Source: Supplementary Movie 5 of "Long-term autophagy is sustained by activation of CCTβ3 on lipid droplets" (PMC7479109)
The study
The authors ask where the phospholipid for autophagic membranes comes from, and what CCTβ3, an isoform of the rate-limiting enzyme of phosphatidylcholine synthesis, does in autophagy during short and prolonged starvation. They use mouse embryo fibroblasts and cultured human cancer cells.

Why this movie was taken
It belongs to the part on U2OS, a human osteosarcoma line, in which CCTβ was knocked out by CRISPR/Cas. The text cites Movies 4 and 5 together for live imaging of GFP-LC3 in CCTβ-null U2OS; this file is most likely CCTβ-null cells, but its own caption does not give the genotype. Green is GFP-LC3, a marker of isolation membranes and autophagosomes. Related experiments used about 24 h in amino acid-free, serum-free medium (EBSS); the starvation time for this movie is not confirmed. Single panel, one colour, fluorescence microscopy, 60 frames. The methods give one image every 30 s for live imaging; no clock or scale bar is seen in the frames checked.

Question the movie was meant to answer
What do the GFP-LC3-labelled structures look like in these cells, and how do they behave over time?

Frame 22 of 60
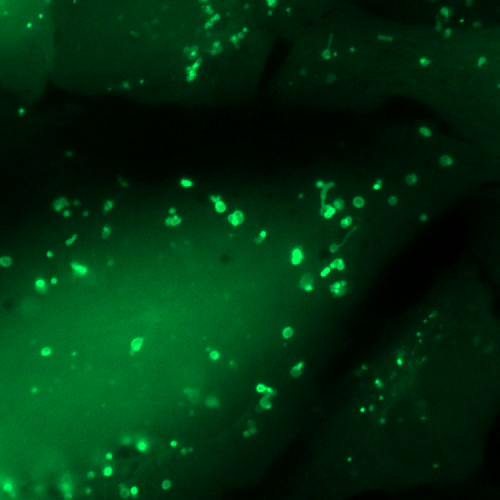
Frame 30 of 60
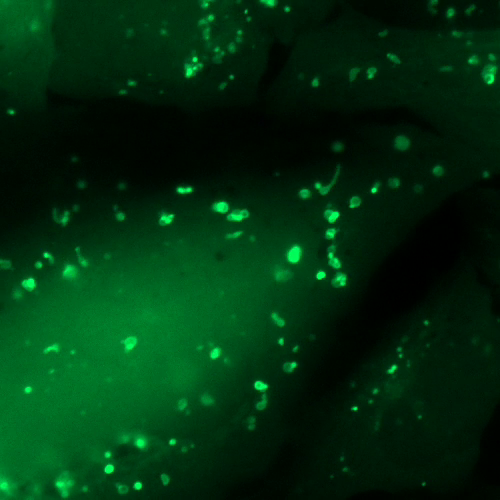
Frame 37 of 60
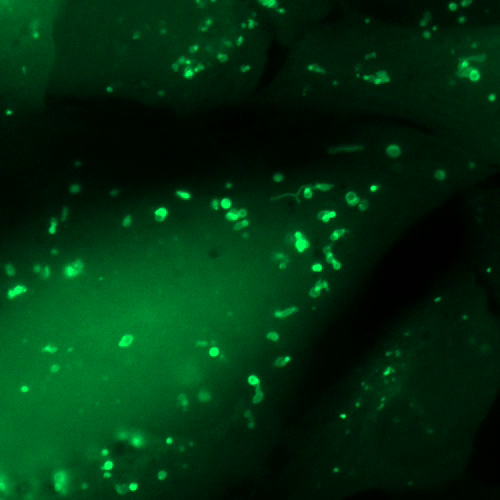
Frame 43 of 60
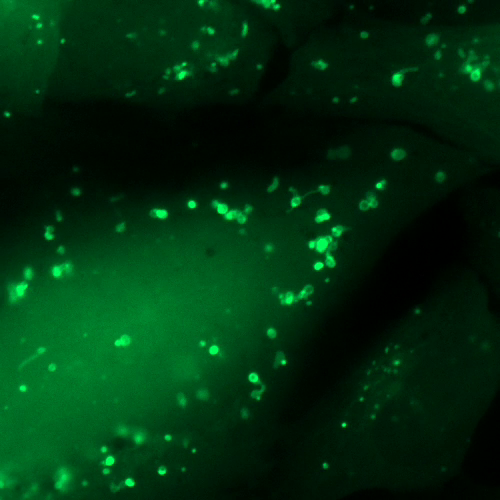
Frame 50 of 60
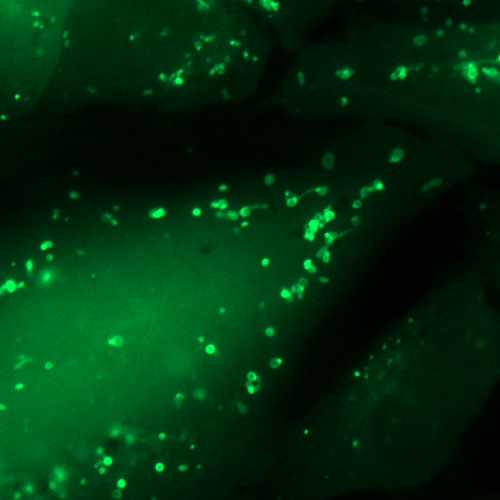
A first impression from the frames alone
A tiny LC3 punctum stays at one site and enlarges into a rounded body: candidate autophagosome biogenesis that the notes missed. Seen: a very small LC3 dot is present at frame 22. It brightens through frames 24 to 30, is elongated at 31 to 34, is a larger oblong body at 36 to 37 and a rounded, dimmer body from about 38 to 41. That body persists to frame 60. It drifts only smoothly, so identity is easy to follow. Known: autophagosomes grow from an LC3 punctum to a ring over several minutes. Inference: at the stated 30 s per frame, most of the growth takes about 7 to 10 min, a plausible biogenesis time. If so, new LC3 membrane still forms in these presumed CCTβ-null cells, which qualifies the notes' view that only existing membrane is reshaped. An existing compartment rising into focus is the main alternative.

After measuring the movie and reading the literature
An LC3 dot grows into a round body
In cells presumed, but not confirmed, to lack the membrane-lipid enzyme CCTβ, one faint dot of the autophagy marker LC3 steadily gained signal, spread and rounded into a lasting ball, most likely a newly forming autophagosome, and 17 of 167 automatically followed bodies in the same movie gained signal in a similar way.

The tests that would settle this cannot be run on a single-plane, one-colour movie: z-stack, early autophagy factor, closure, lipid label, genotype, and a wild-type U2OS movie. What follows is about one body followed closely, plus a count.

The reader's event is real. A faint GFP-LC3 dot at frame 22 gains signal, changes shape and persists as a round body to frame 60. Summed signal rises almost linearly to frame 34, about nine-fold after frame 23, then stays flat. After that only the outline changes: it spreads and dims, then tightens. Close views show a dot, a curved strip, a wedge, a broad body and a ball, the order expected of a phagophore that opens and rounds. At 30 s per frame, stated in the Methods but not in the file, each phase takes about 5 min.

An automatic search finds similar gradual growth in 17 of 167 tracks and in 0 of 169 when the movie is reversed. I checked 9 of the 17 by eye; their rise times vary widely (3 to 45 frames for all 17), so some may not be births. Movie 4 gives 11 of 262 against 6 of 249, which is weak. Focus drift fits poorly: the dot starts small and sharp, and neighbours do not brighten together, although two rose somewhat. The rod above keeps its signal during the first seven frames of growth, then loses about 1,000 units, so it is not the main source. Whether it left the seed behind is open; the tail test was indecisive.

The rod also began as a dot and stretched only after its signal levelled off. In 2 of 9 growth events viewed, elongation clearly came after loading and before rounding. This fits the authors' reading of elongated LC3 shapes as isolation membranes that mature slowly, but older rods were not traced.

The biological lesson is modest. The paper's EM already counts autophagosomes and isolation membranes in CCTβ-null U2OS, and the authors place the enzyme after initiation. Births are therefore expected. Live emergence is shown in MEFs, and disk-to-cup shaping is known. What remains new is the time course of single bodies in presumed null cells. The micrographs of Supplementary Fig 7 were not seen.

I judge autophagosome formation about 80% likely for this body. Membrane growth, closure and any role of CCTβ are not shown. Next, time loading and rounding separately in null, rescued and wild-type cells with WIPI2 or ATG13.

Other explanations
1. Existing compartment rising into focus: about 7%. For: single plane. Against: sharp small start, plateau, shape series, 17 to 0 in this movie. Movie 4 (11 to 6) does not help.
2. Remnant of the retracting rod as the seed: about 25%, compatible with biogenesis and so not part of the sum. For: faint tail from the rod base at f20-21 toward the site. Against: the tail test is indecisive; rod blur fills the test box at f19-21, and one control box was also filled by a neighbour.
3. Signal drained from the rod: about 3%. Rod body 11,569 to 11,060 at f22-29 while the dot rose 563 to 3,875; rod then reads about 10,000-10,500 at f30-34 and about 13,000 at f35-37 after contacts. A partial gain from the 1,000 drop at f30 cannot be excluded.
4. Fusion of visible vesicles: about 5%. No large step, no bright arrival. Faint vesicles untested.
5. Non-canonical LC3 on a single membrane, or aggregate: about 5%, untested.

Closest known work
Nearest: PMC7479109 (opened; the source): live emergence of GFP-LC3 bodies in MEFs, and EM of residual autophagosomes in CCTβ-null U2OS. New here: only the time course of LC3 gain and rounding of single bodies in presumed null U2OS.
PMC10511054 (opened, passages): 3D CLEM, disk to cup to closed body in starved MEFs; same shapes, fixed normal cells.
PMC9562894 (opened, passages): elongated phagophores near closure, live imaging plus EM; HEK293, DFCP1/ATG13.
PMC7469489 (opened, passages): PCYT1A loss compromises autophagosome formation or maintenance; other isoform, no live birth seen in passages read.
PMC9713711 and PMC12013414 (not opened, abstract openings only): yeast phosphatidylcholine loss impairs completion; closure block and Atg8 proteins in expansion.

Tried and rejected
Shared focus drift: not supported. Rod as main signal source: not supported. Births close to bright bodies: median 23 px against null 29 (95% 22-35), not significant. Tail at the rod base: indecisive. Movie 4 asymmetry: weak, 11 to 6. Looser rule: 19 forward and 1 reversed in Movie 5; 15 and 8 in Movie 4. A check gave no output and was redone as a check.

